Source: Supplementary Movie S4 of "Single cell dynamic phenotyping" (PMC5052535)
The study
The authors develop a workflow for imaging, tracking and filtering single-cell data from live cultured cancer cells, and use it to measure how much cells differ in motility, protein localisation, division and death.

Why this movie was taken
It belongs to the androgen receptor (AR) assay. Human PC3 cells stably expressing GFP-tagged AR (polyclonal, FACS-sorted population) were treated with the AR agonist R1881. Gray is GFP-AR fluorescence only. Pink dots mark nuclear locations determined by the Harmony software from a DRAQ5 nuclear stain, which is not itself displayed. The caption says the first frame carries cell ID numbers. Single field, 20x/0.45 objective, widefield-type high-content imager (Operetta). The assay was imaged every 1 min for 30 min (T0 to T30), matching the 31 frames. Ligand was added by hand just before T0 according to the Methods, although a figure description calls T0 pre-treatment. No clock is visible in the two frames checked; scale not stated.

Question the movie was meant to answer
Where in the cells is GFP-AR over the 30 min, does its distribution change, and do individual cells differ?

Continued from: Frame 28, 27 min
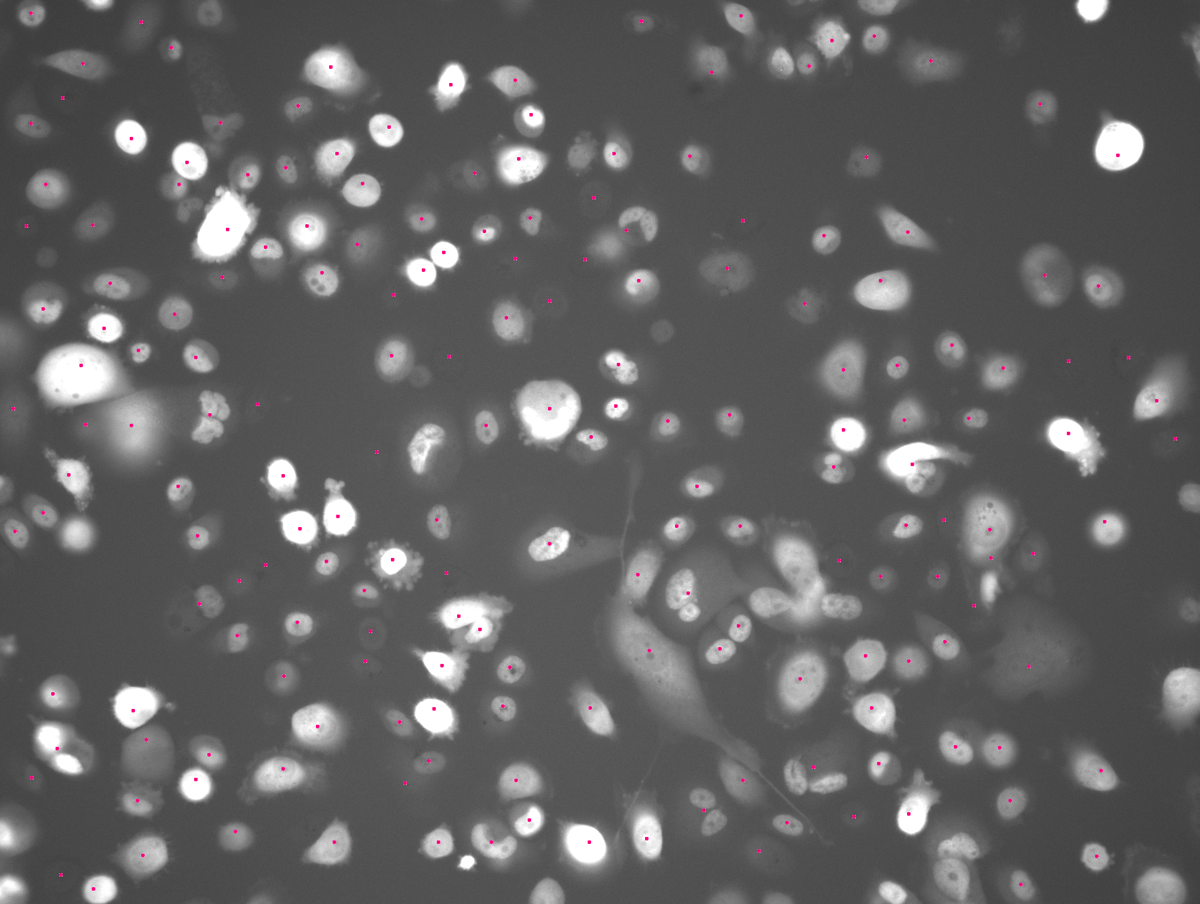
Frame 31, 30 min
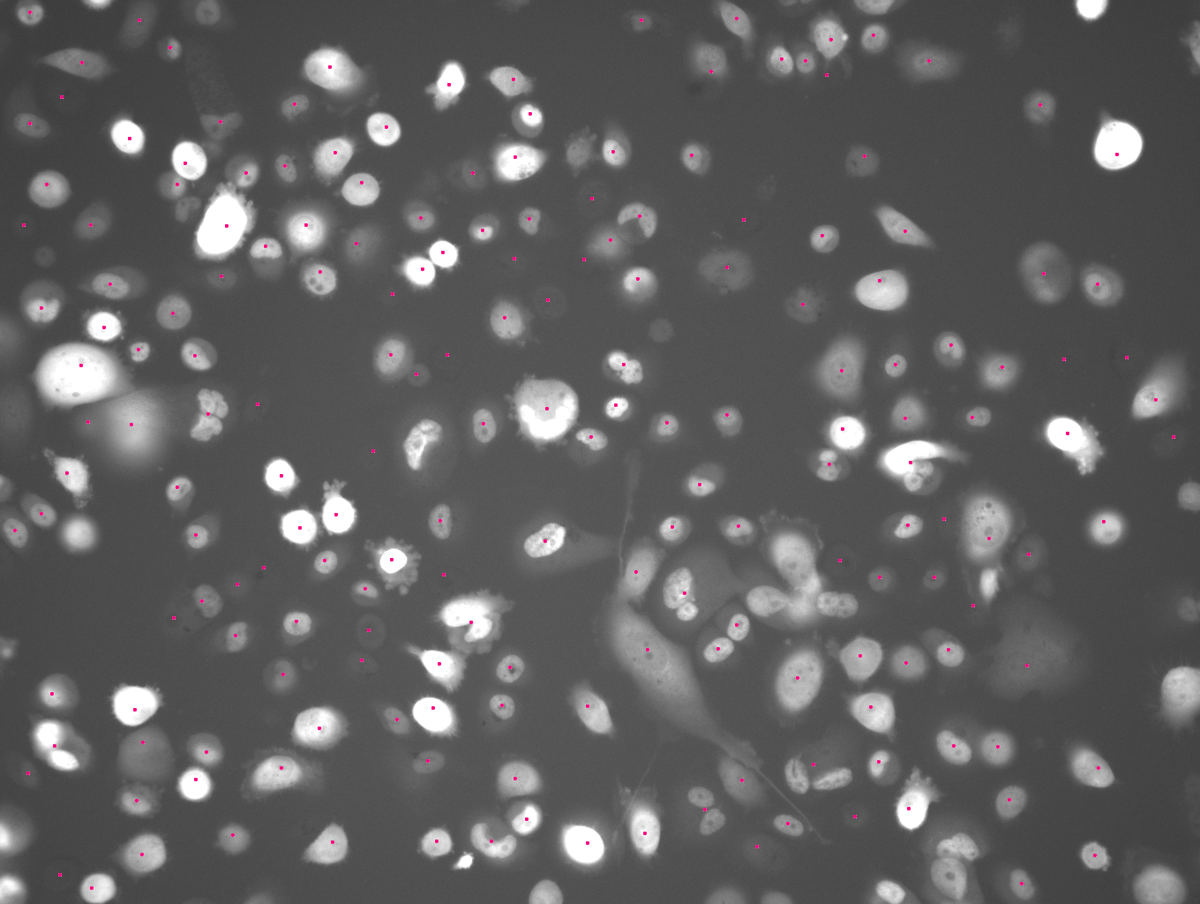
Over these last three minutes the receptor has reached a plateau, with no cell making a clear new nuclear shift; nuclear signal is flat across nearly all measurable cells. The large spread cell in the lower-centre cluster ends with about five times as much GFP-AR signal in its mottled, lobed nucleus as in its cytoplasm. The long spindle cell stays nearly uniform, and the large flat cell at lower right still shows no visible nuclear excess. Because these flat cells lie in one dish under the same ligand, their differences probably reflect transport, retention or chaperone release, although overlying cytoplasm can mask modest nuclear gain. The movie therefore supports a gradual, unequal response rather than a uniform one, and without a vehicle control it cannot assign every nuclear signal to R1881.

Cortical remodelling does not plateau. The bright cell near the bottom right replaces its stalk with a fringe of short projections, and the central cell buds blebs along its lower left side and draws most of them back by 30 min. The brightest upper-left cell withdraws its pointed top protrusion. Such turnover needs an active cortex and energy, but does not by itself show that these cells are healthy.

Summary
In the classical model, AR waits in the cytoplasm with chaperones until an agonist exposes its nuclear localisation signal. Importins then carry it into the nucleus, where chromatin binding helps retain it. Here, PC3 cells began with unequal GFP-AR levels and mixed locations: some already had bright nuclei, many were nearly uniform, and a large flat cell excluded receptor from its bilobed nucleus. By 6 min nuclei had emerged in several spread cells. Nuclear gain was fastest between 6 and 10 min, reached half its final size by about 9 min, and slowed from about 17 min. In measurable cells the median nuclear signal ended about 1.5 times its start, flat from 27 to 30 min. In the large lower-centre cluster cell the nucleus-to-cytoplasm ratio rose from about 1.5 to 5 as its cytoplasm faded. The flat cell lost visible exclusion by about 19 min but never gained a visible excess. Meanwhile, cells blebbed, ruffled, retracted and migrated. Many margins became smoother, so changing thickness and focus contribute to some apparent enrichment, but the unchanged spindle cell argues against focus as the whole cause. Blebbing cells stayed mechanically active.

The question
The movie answers this largely. GFP-AR starts in cytoplasm, nucleus or both, then becomes more nuclear in most measurable cells, mainly between 4 and 19 min. The 0 and 14 min frames show the change best in the large cluster cell and the teardrop-shaped cell; 23 and 30 min show the near-plateau. In other work on clonal PC3 cells with GFP-AR and a different agonist, translocation was seen in 20 to 30 min (PMC4776155), a similar time scale. Individual cells clearly differ: those two end strongly nuclear, while the long spindle cell stays almost uniform and the flat cell reaches only near equality. Saturation, rounding and overlying cytoplasm prevent reliable ratios in many cells. Without vehicle-treated cells, R1881 cannot be proved as the cause.

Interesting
First, the spindle cell stays nearly uniform throughout while close neighbours accumulate nuclear receptor. Limited ligand-dependent release, weak retention or fast export could explain this. Modelling elsewhere suggests that the chance of crossing the nuclear envelope is a key control on AR entry (PMC4776155), so pore or importin capacity is another candidate. The difference is clear, its cause unknown; confocal imaging across ligand doses, with photobleaching and export inhibition, would separate these.

Second, several cells have bilobed or multilobed nuclei, including a left-hand cell whose lobes are faint at the start, clear by about 4 min and kept to 30 min. Failed cytokinesis or missegregation could produce them. I am fairly confident of the shape, not its origin; DNA content, lamin staining and longer lineage imaging would help. Nuclear shape could also be compared with import rate.

Third, the elongated cell above the cluster slides its bright nucleus out of its rounded end, mostly between 6 and 19 min. The nucleus stretches as it passes into the narrower part, then rounds out again, and the abandoned end narrows and retracts. This could be ordinary migration or active nuclear repositioning. The movement is clear, and any ligand link is speculative; a vehicle control, actin and microtubule labels, and myosin or dynein inhibition would test it.

